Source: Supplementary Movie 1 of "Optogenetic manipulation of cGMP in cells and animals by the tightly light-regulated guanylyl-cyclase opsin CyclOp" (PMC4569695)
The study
The authors test BeCyclOp, a fungal rhodopsin joined to a guanylyl cyclase domain, as an optogenetic tool for controlling the second messenger cGMP with light, in Xenopus oocytes, HEK293T cells and living C. elegans.

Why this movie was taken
It is part of the behavioural tests. C. elegans express BeCyclOp (with mCherry, from the flp-17 promoter) in the BAG neurons, a pair of O2/CO2 sensory neurons in the head that use cGMP signalling. The opsin needs added all-trans retinal to work; the caption does not say whether these animals received it. Several worms are filmed together on an agar plate, in greyscale transmitted light; no fluorescence is shown. The movie opens with a title card. The worms are filmed before and during several pulses of green light (530 nm in the caption; the related experiment in the text used blue, 470 nm). Playback is 3 times real speed. Pulse times, frame interval and scale are not given for this movie.

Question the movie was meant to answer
Does lighting BeCyclOp in the BAG neurons change how the worms move, and if so, how and when relative to the light pulses?

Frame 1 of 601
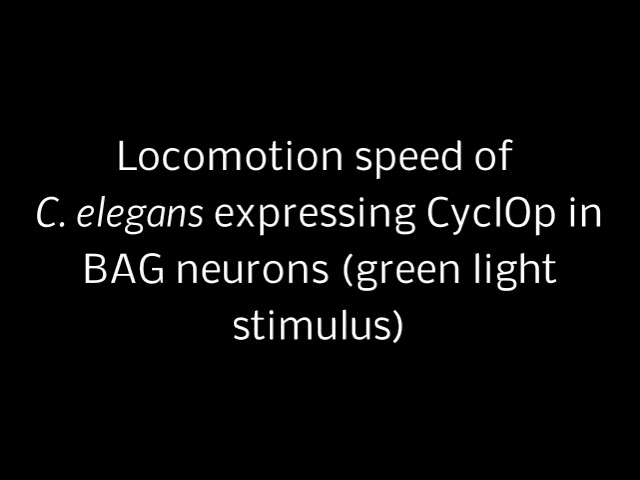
The system is a two-cell sensor coupled to a whole-body motor circuit. In work on normal worms, the BAG pair in the head responds to falling O2 or rising CO2 when guanylyl cyclases make cGMP (GCY-31/GCY-33 for O2, GCY-9 for CO2). The cGMP opens TAX-2/TAX-4 cation channels, so BAG depolarizes and releases glutamate and neuropeptides onto interneurons that set crawling speed and direction. Phosphodiesterases then remove the cGMP. Crawling itself comes from motor neurons driving alternating dorsal and ventral muscle contraction, which sends bends along the body.

BeCyclOp bypasses the gas sensors: once retinal is bound, green light should switch on its cyclase and raise cGMP directly in BAG. The movie tests whether that step alone alters locomotion. Since BAG activation by an O2 drop is known to slow worms, slowing during light is the likely prediction, with recovery as cGMP is cleared. Neither cGMP nor BAG activity is visible here, so movement is the only readout, and without a retinal-free control, a direct response to light would remain possible.

No animal has appeared yet; the title card names only CyclOp in BAG, green light and locomotion speed, so the worms' baseline state is still unknown.

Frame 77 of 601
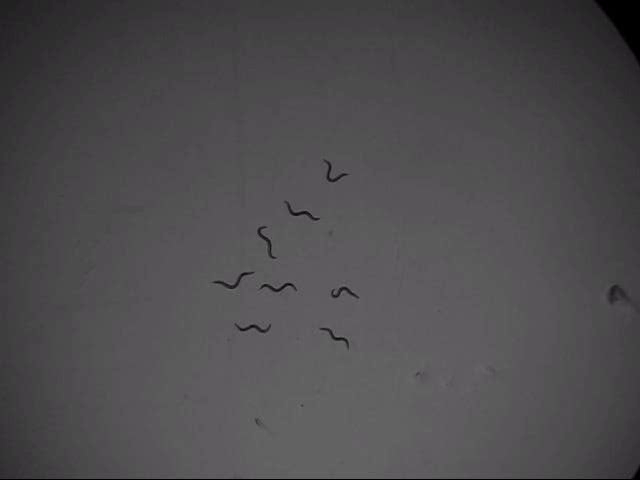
The motor circuit is intact in all eight worms now on the agar: each body holds a wave of alternating bends, the posture produced when excitatory motor neurons contract muscle on one side while GABA neurons relax the opposite side. Most carry about one to one and a half waves, typical of crawling on a firm surface, and none lies straight or limp as a paralysed animal would. One worm has hooked one end tightly, perhaps a steep head bend or the start of a turn, but one still posture cannot tell these apart or give direction.

The worms sit in a loose group facing various ways, probably because they were placed there recently. No bacterial lawn is evident; if they are off food, they would be expected to roam fairly fast, leaving room for BAG to slow them. Nothing here marks a green pulse, so this is probably the pre-light baseline, with speed still unmeasured.

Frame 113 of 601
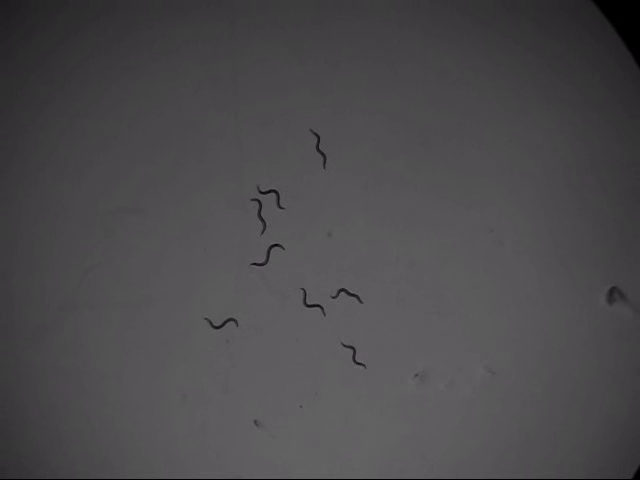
Forward crawling is the default here: seven of the eight worms travel roughly half to one body length, bends continually re-forming along their bodies as they go. In other work, AVB interneurons favour this state by driving B-type motor neurons, while stretch feedback helps pass each bend from head to tail. These worms keep or gently curve their headings, with no clear long reversal or deep omega turn, so the reversal circuit is probably quiet. They move in several directions, which argues against one shared gradient steering them.

The exception is the hooked worm, which loosens its hook but stays almost in place. That looks more like a pause or head movement than a completed turn. Because its neighbours keep going, this is probably individual variation rather than a response to light.

No pulse is marked and no group-wide slowing appears, consistent with a pre-light baseline. The actively moving worms leave room for BAG cGMP to slow them.

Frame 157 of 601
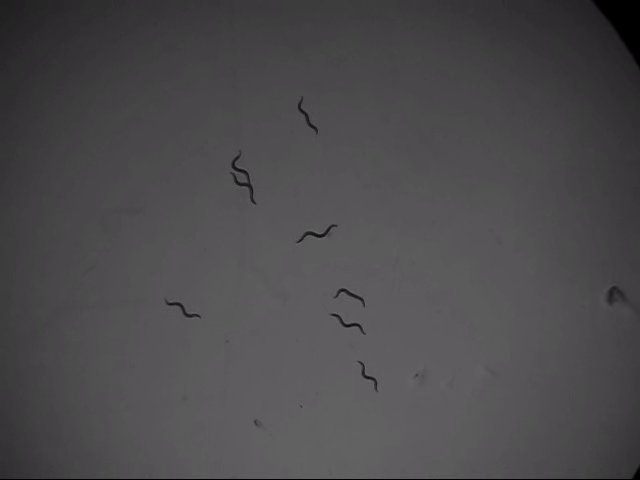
The forward-crawling circuit keeps running without a break. Seven worms advance at fairly even rates, from about half to just over one body length, as bends keep travelling along them. Each holds its own speed, with no shared stop or synchronous slowing, so these frames show no sign that BAG output is braking the group. If green light was on at all, it had no obvious effect yet.

Two neighbours come into contact and partly overlap, yet both keep advancing. In other work, a firm touch to the nose, sensed by ASH and partner neurons, can drive AVA to command a reversal. Here the contact was probably too gentle, or mostly along the flank, to do so.

One worm, probably the formerly hooked one, still stays in place and reshapes mainly one end. Its long stay makes a brief pause less likely. It may simply be a low-activity individual, so it would reveal little about slowing.

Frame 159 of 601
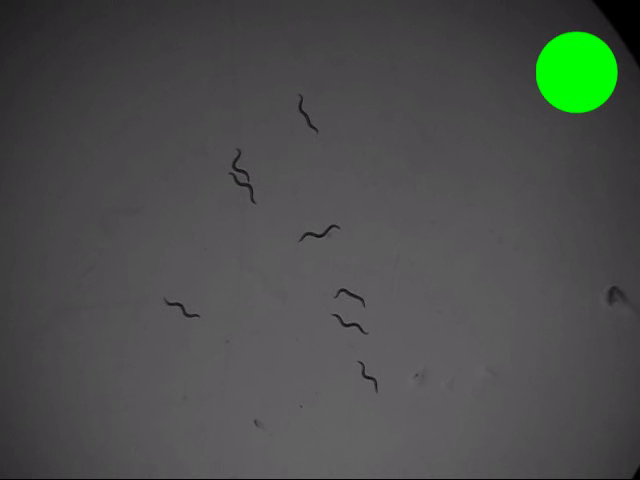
BAG has probably just entered its first light pulse: an added disc, presumably the light-on indicator, appears between these two frames. If the animals have retinal, light is now isomerizing it in BeCyclOp and switching on the attached cyclase. From other work, this enzyme starts within a fraction of a second, so cGMP should begin to build up and open TAX-2/TAX-4, though none of this is visible here.

Behaviour has not yet changed. Several worms still edge forward by a few per cent of a body length, with the same headings and bends, and none starts a reversal or stops abruptly. The interval is too short to judge slowing, since BAG must still depolarize, release transmitter and act through interneurons on the motor circuit.

The marker's timing supports reading the preceding crawling as the pre-light baseline. The nearly stationary worm was inactive before onset, so its stillness cannot be attributed to the light.

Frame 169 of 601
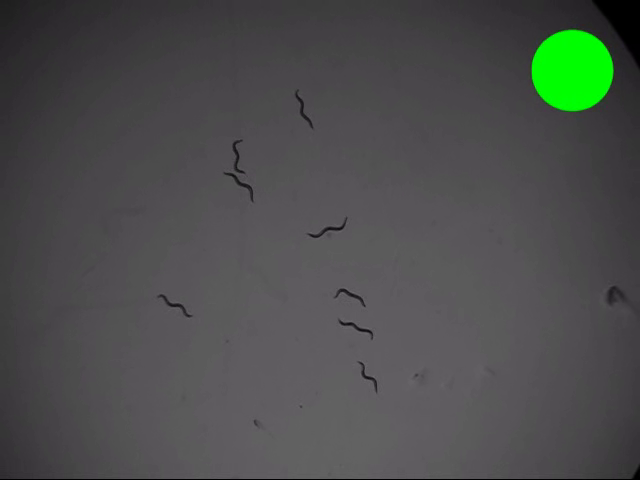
BAG has now been under light long enough for an early motor effect, and the crawling shows a hint of braking but no clear shared stop. Six worms still gain roughly a tenth to a quarter of a body length. The upper worm of the touching pair and the middle worm keep their pre-light pace, the second-lowest and leftmost run slightly under theirs, and the uppermost drops to about two thirds. The lower worm of the pair slows most, to about a quarter of its earlier pace. That would fit cGMP building up in BAG and peptide or glutamate release beginning to reduce forward drive, but its head lies beside its neighbour's tail, so contact could also have slowed it.

Two worms, not just the one noted earlier, now hold both place and posture. The second, the lowest, was already stopping as the light came on, so its stop could be a chance pause. Both keep their body bends, arguing against loss of muscle tone. The touching pair has nearly separated without a long reversal, so there is no sign of an escape response.

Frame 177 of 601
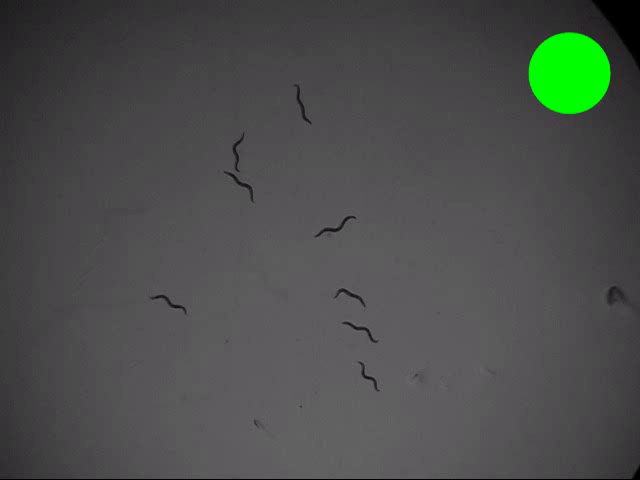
The forward motor programme is still running in most of the group but with less drive, as expected if BeCyclOp is raising cGMP in BAG and its output is starting to restrain the locomotor interneurons. Five worms gain roughly 0.15 to 0.2 of a body length on unchanged headings, and their bends keep re-forming. Each of them, however, now moves about a fifth to a third below its own pre-light pace, and such a parallel loss is harder to explain by one worm's chance pause.

The lower worm of the formerly touching pair has lost its forward motion altogether and begins to slip backward by a few per cent of its length, the first hint of a switch toward the reversal circuit. Its head still lies close to its neighbour's tail, so touch remains an alternative cause. The lowest worm and the persistently still one hold their postures. No deep turn appears, and the gradual onset speaks against a fast startle. The response looks slow and graded, perhaps because cGMP or peptide output takes time to build up.

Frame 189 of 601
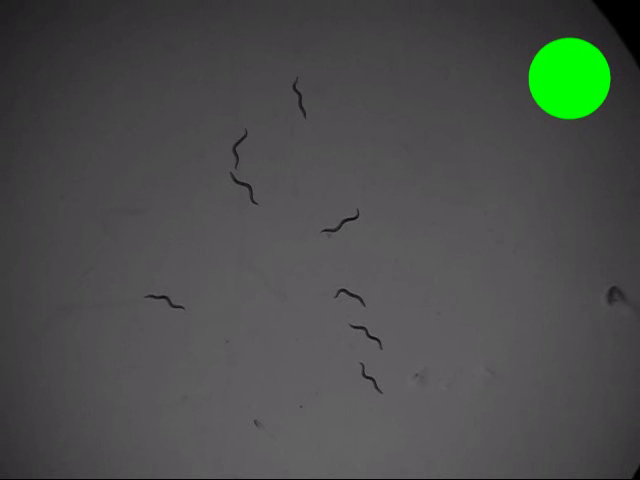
Forward drive keeps falling across the group, which is the first clear sign of BAG acting as a brake. Five worms still creep forward by only about a tenth to a fifth of a body length, and four of them now move at roughly half their pre-light pace or less; the leftmost is coming to a halt by the end. Only the uppermost holds about two thirds to three quarters of its earlier speed. Because the loss is spread over most of the group and deepens with time under light, it fits cGMP-driven BAG release dampening locomotor interneurons, although eight worms cannot exclude a chance fluctuation.

The lower worm of the formerly touching pair is backing along its own body by about a tenth of its length. In other work, AVA command neurons drive such reversals, so its motor state has probably flipped from forward to backward. The lowest worm edges forward slightly and the persistently still one stays fixed. Bends keep re-forming, so motor neurons and muscles still work and this is a change of command rather than paralysis.

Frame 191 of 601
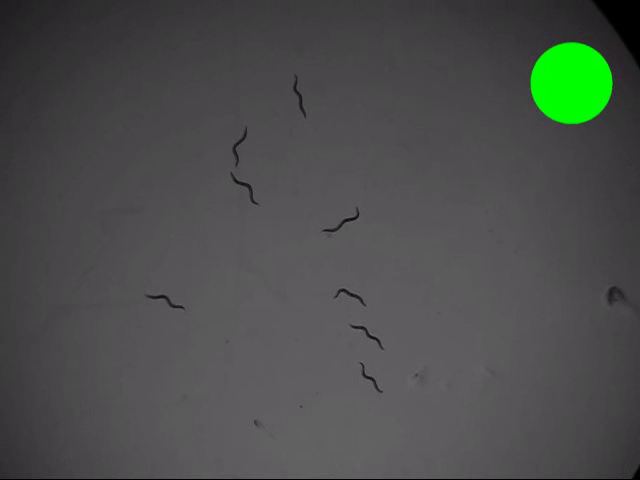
The locomotor circuit is still in its slowed state, and this interval is too short to show a new change in speed. The uppermost worm, the upper member of the formerly touching pair, the middle worm and the second-lowest worm each edge along their existing headings by about 4 to 6 per cent of a body length. The lower member of the pair and the leftmost worm make no clear forward gain, and the lowest and persistently still worms keep their postures.

These small steps neither confirm nor rule out the braking on their own. No worm turns deeply or goes limp, so BAG output, if raised by cGMP, has reduced forward drive without disabling the muscles.

The light indicator sits in a slightly different place, as it has from frame to frame since it appeared, but it never goes off. BAG is therefore probably under one continuous exposure, with no dark gap in which phosphodiesterases could clear its cGMP.

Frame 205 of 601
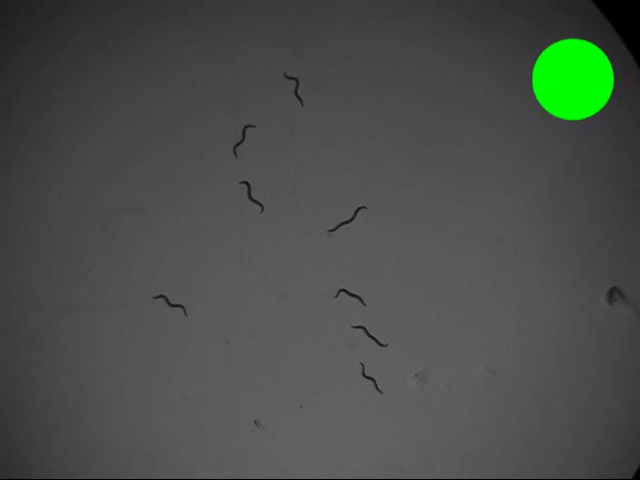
BAG's apparent brake is now at its strongest so far, and in two worms the motor circuit has switched from forward to backward. The lower member of the formerly touching pair and the leftmost worm both back along their own tracks by about a fifth of a body length. The leftmost had no neighbour near its head, so touch cannot explain its reversal. The middle and second-lowest worms gain less than a tenth, a small fraction of their pre-light pace, and the lowest has stopped beside the persistently still one.

Two worms resist: the uppermost and the upper member of the pair each gain a fifth to a quarter. The uppermost swings its leading end sharply to one side, but its body keeps following forward.

Averaged over all eight with backward motion subtracted, progress is only about an eighth of that just before light. In other work, a CO2 rise, which excites BAG among other neurons, briefly slows worms off food and then raises reversals (PMC3115024). The same order here suggests that cGMP in BAG may engage a similar programme, though a direct light response is not excluded.

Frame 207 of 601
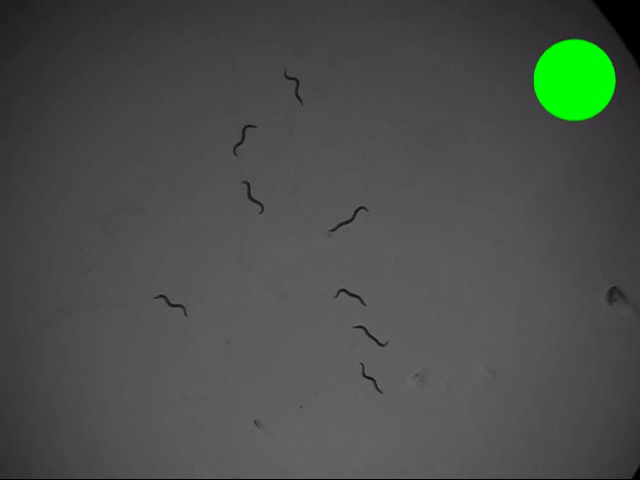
The motor circuits keep the states they had reached, while the light indicator shows BAG still under exposure. The lower member of the formerly touching pair and the leftmost worm go on backing by about 5 to 7 per cent of a body length, so their reversals are sustained rather than brief twitches. The uppermost worm and the upper member of the pair edge forward by a similar amount, and the second-lowest by slightly less. The middle worm mainly adjusts an end, and the lowest and persistently still worms hold their postures.

These shifts are too small to show a new response over so short a time. They do show that forward drive, slowing and reversal coexist under the same light, with body bends kept throughout. If BeCyclOp is raising cGMP, BAG output is therefore biasing each worm's command circuit rather than imposing one shared stop. Worms may differ in opsin level, in the retinal they took up, or in their state when the light came on.

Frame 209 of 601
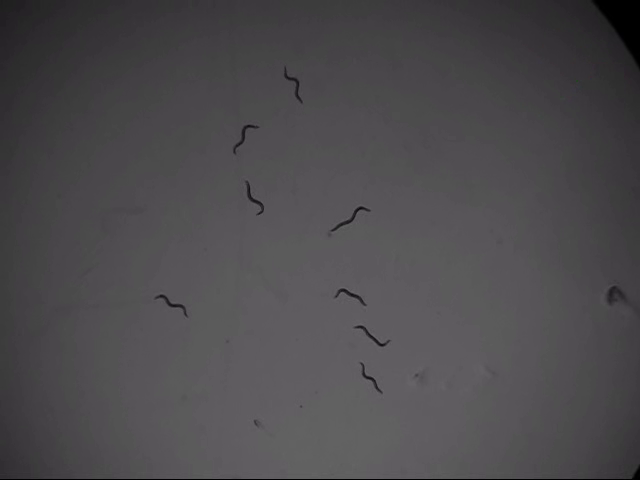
BAG's first light exposure has probably just ended: the light-on indicator disappears right after the previous frame, closing a single pulse of roughly 50 frames. If BeCyclOp was active, cGMP synthesis should now stop, since in other work the enzyme's activity falls with a time constant of about 0.3 seconds in the dark (PMC5967339). Phosphodiesterases then clear the remaining cGMP, and BAG output may outlast the light, especially if peptides carry it.

No off-response is visible yet. The lower member of the formerly touching pair is still backing, by a few per cent of a body length, and the leftmost has not resumed forward travel. The uppermost worm and the upper member of the pair slip forward as they did under light, while the middle and second-lowest barely move. The lowest and the persistently still worm stay in place. No worm suddenly speeds up, but this interval is too short to expect a clear recovery.

The dark period now offers a useful comparison: group-wide acceleration and an end to the reversals would support a BAG brake, whereas unchanged speed would weaken it.

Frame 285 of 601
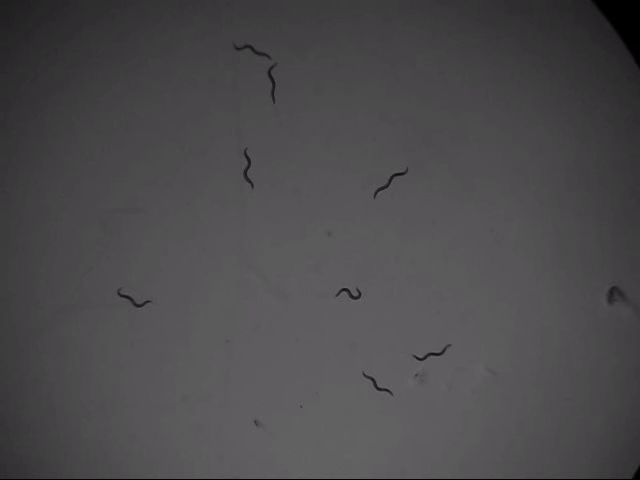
Forward drive returns in the dark, as expected if a BAG-dependent brake is lifting while phosphodiesterases clear cGMP. The lower of the formerly touching pair and the leftmost worm keep backing for only the first several frames, then both go forward again. The middle and second-lowest worms, nearly stalled late in the pulse, are back to a steady crawl within about 15 frames. The group's mean progress rises from about a fifth of a body length per 40 frames at light-off to about two thirds within some 25 frames, then holds there. Six worms make net gains of about 0.7 to 1.4 body lengths. The short lag could reflect lingering cGMP or peptide signalling, though neither is visible.

The persistently still worm bends again and curls one end into a tight hook without travelling. The lowest worm only creeps, so its stop is not undone by darkness and was probably unrelated to light.

A fall during light followed by recovery in the dark makes chance less likely, but the middle and second-lowest worms had begun to pick up just before light-off. Recovery may therefore follow time since onset as much as darkness. A repeat at the next pulse is needed, and a direct light effect remains possible.

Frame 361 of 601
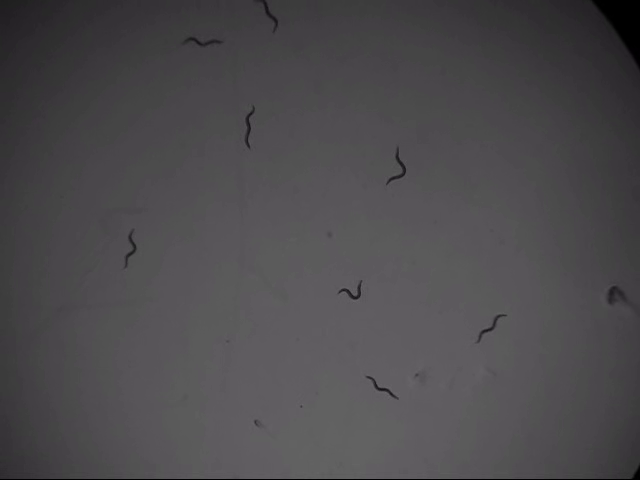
Without light, forward drive stays at about its recovered level for most of this interval, so any BAG-dependent brake is probably already gone. Five worms gain about 0.9 to 1.5 body lengths, much as in the last dark interval, and the fastest is leaving the field. Three of them, including that worm, ease off toward the end, while the two others (the leftmost and second-lowest) keep a steadier pace as they curve onto new headings. Worms can therefore slow without light, but here they do so one at a time, and the two that keep going are among those that slowed or reversed during the pulse.

The worm above the hooked one advances, backs up a small fraction of its length, then goes forward with its leading end reoriented. In other work, such brief spontaneous reversals reflect AVA command neurons taking over from AVB during local exploration. So a single reversal does not require light either. The hooked worm opens its hook without travelling, and the lowest barely creeps. These mixed states make a group-wide change locked to the next pulse the more convincing test.

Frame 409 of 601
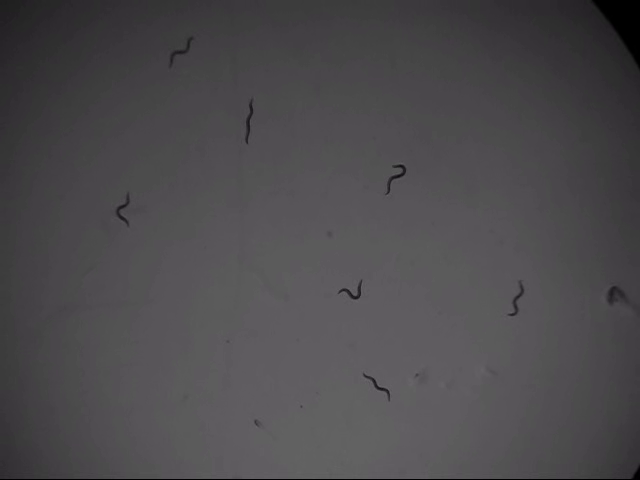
Forward drive now varies widely between worms in the dark, so BAG stimulation is not needed for slow or paused crawling. The leftmost and second-lowest worms each advance nearly a body length; the second-lowest swings its leading end round and its body follows in a smooth turn. The fastest finishes leaving the field. The worm beside it first holds place, then bends its leading end and gains about half a length on a new heading. The next one down creeps only about a sixth of its length.

The worm above the formerly hooked one goes forward and back, reverses by about a quarter of its length, then curls one end tightly. This probably reflects local exploration, in which a spontaneous reversal is followed by a sharp reorienting bend.

The formerly hooked worm freezes its posture with no light indicator visible, so its stillness during the pulse is weak evidence for a BAG effect. With several worms already slow, the next pulse starts from a mixed baseline, and the steady crawlers will be its best test.

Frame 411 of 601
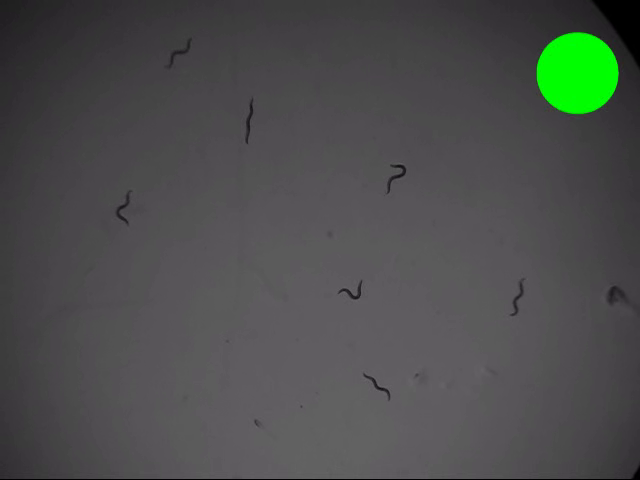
BAG has probably entered its second light pulse: the light-on indicator returns between these frames, after roughly 200 dark frames. If the opsin carries retinal, cGMP synthesis should be restarting from near its resting level, since that gap is probably long enough for phosphodiesterases to have cleared any cGMP left from the first pulse.

The motor circuit shows no immediate response. Of the seven worms left in the field, the uppermost, leftmost and second-lowest still slip forward by several per cent of a body length on unchanged headings, so forward drive continues through light onset. The tightly curled worm, the formerly hooked one below it, the lowest and the one nearest the uppermost essentially hold their postures. They were already slow or paused in the dark, so their stillness is not a light effect.

No worm reverses or flinches, which argues against a very fast startle to light. The three crawlers now offer the clearest test of whether BAG can brake locomotion.

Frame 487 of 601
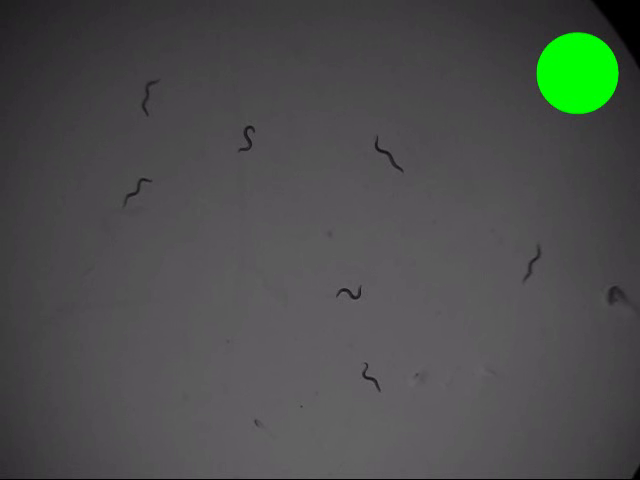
BAG has stayed under light for longer than in the first pulse, and most crawlers brake again, then partly escape. The leftmost and second-lowest worms and the curled worm, which had begun to slide out through its bend, all crawl on for about 15 frames. All three then come nearly to a standstill together, about 20 to 40 frames after onset, at a tenth or less of a body length per 40 frames. The uppermost alone keeps a steady pace, as it largely did in the first pulse. A shared stop repeated at a similar delay fits BAG output dampening forward drive better than staggered pauses do.

Reversals follow. The worm nearest the uppermost, paused since before light, backs by nearly half a body length and then curls its leading end deeply, as in the start of an omega turn; the lowest backs by a similar distance. In other work, BAG and AFD together promote turning when CO2 rises (PMC3115024), so these could be part of one programme.

The three stopped worms resume crawling while the light stays on, the once-curled one on a new heading. BAG or its downstream interneurons may adapt, or the opsin may bleach, which is reported for it in continuous light (PMC5967339). The formerly hooked worm stays in place.

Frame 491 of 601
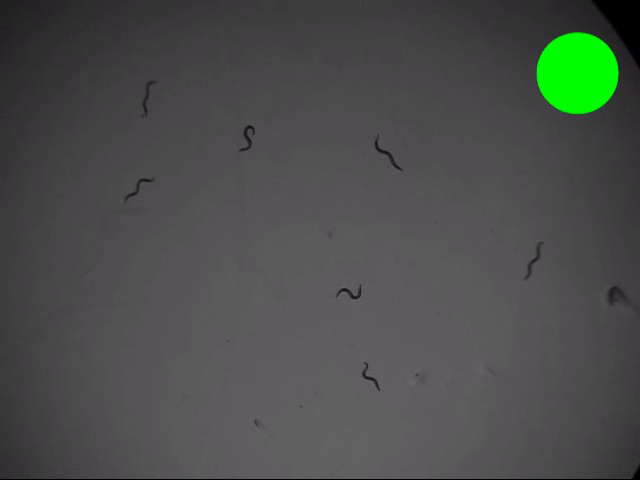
BAG is still under light, now for about 80 frames, yet the forward motor programme is running again in three of the seven worms. The two leftmost and the rightmost each slip along their own axes by roughly 6 or 7 per cent of a body length on unchanged headings. Per frame, that is close to or somewhat below the pace they had just before this pulse, so late in the light little brake remains in these animals. That would fit a BAG response that fades during the exposure.

The S-shaped worm is not idle: after its reversal it curls its leading end further round, deepening the bend of an omega turn. The worm to the right of it moves only slightly, and the lowest and formerly hooked worms hold their postures with bends kept, so low drive here is not lost muscle tone.

No new reversal begins. Crawling, turning and near-still worms coexist under the same exposure, so BAG stimulation does not fix one locomotor state, although the turn now under way began with a reversal under light.

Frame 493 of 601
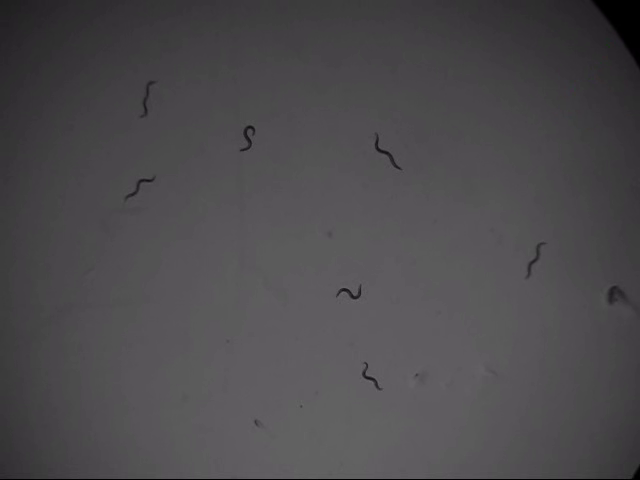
BAG's second light exposure has probably just ended: the light-on indicator vanishes right after the previous frame, closing a pulse of about 80 frames, compared with about 50 for the first. If BeCyclOp was active, cGMP synthesis should now be stopping, but phosphodiesterases may not yet have cleared what was made.

The motor circuit shows no off-response at this scale. The rightmost worm barely shifts, bending its leading end slightly, and the two leftmost worms slip forward by a few per cent of a body length. The S-shaped worm keeps its leading end tightly curled, still within the turn it began under light, and the others hold their postures. None reverses or surges, so light offset causes no immediate startle.

Several worms had already regained much of their pace late in the pulse, leaving little brake to release in them. A further rise now would therefore be weaker evidence than the recovery after the first pulse, and a restart in only one or two worms could be spontaneous.

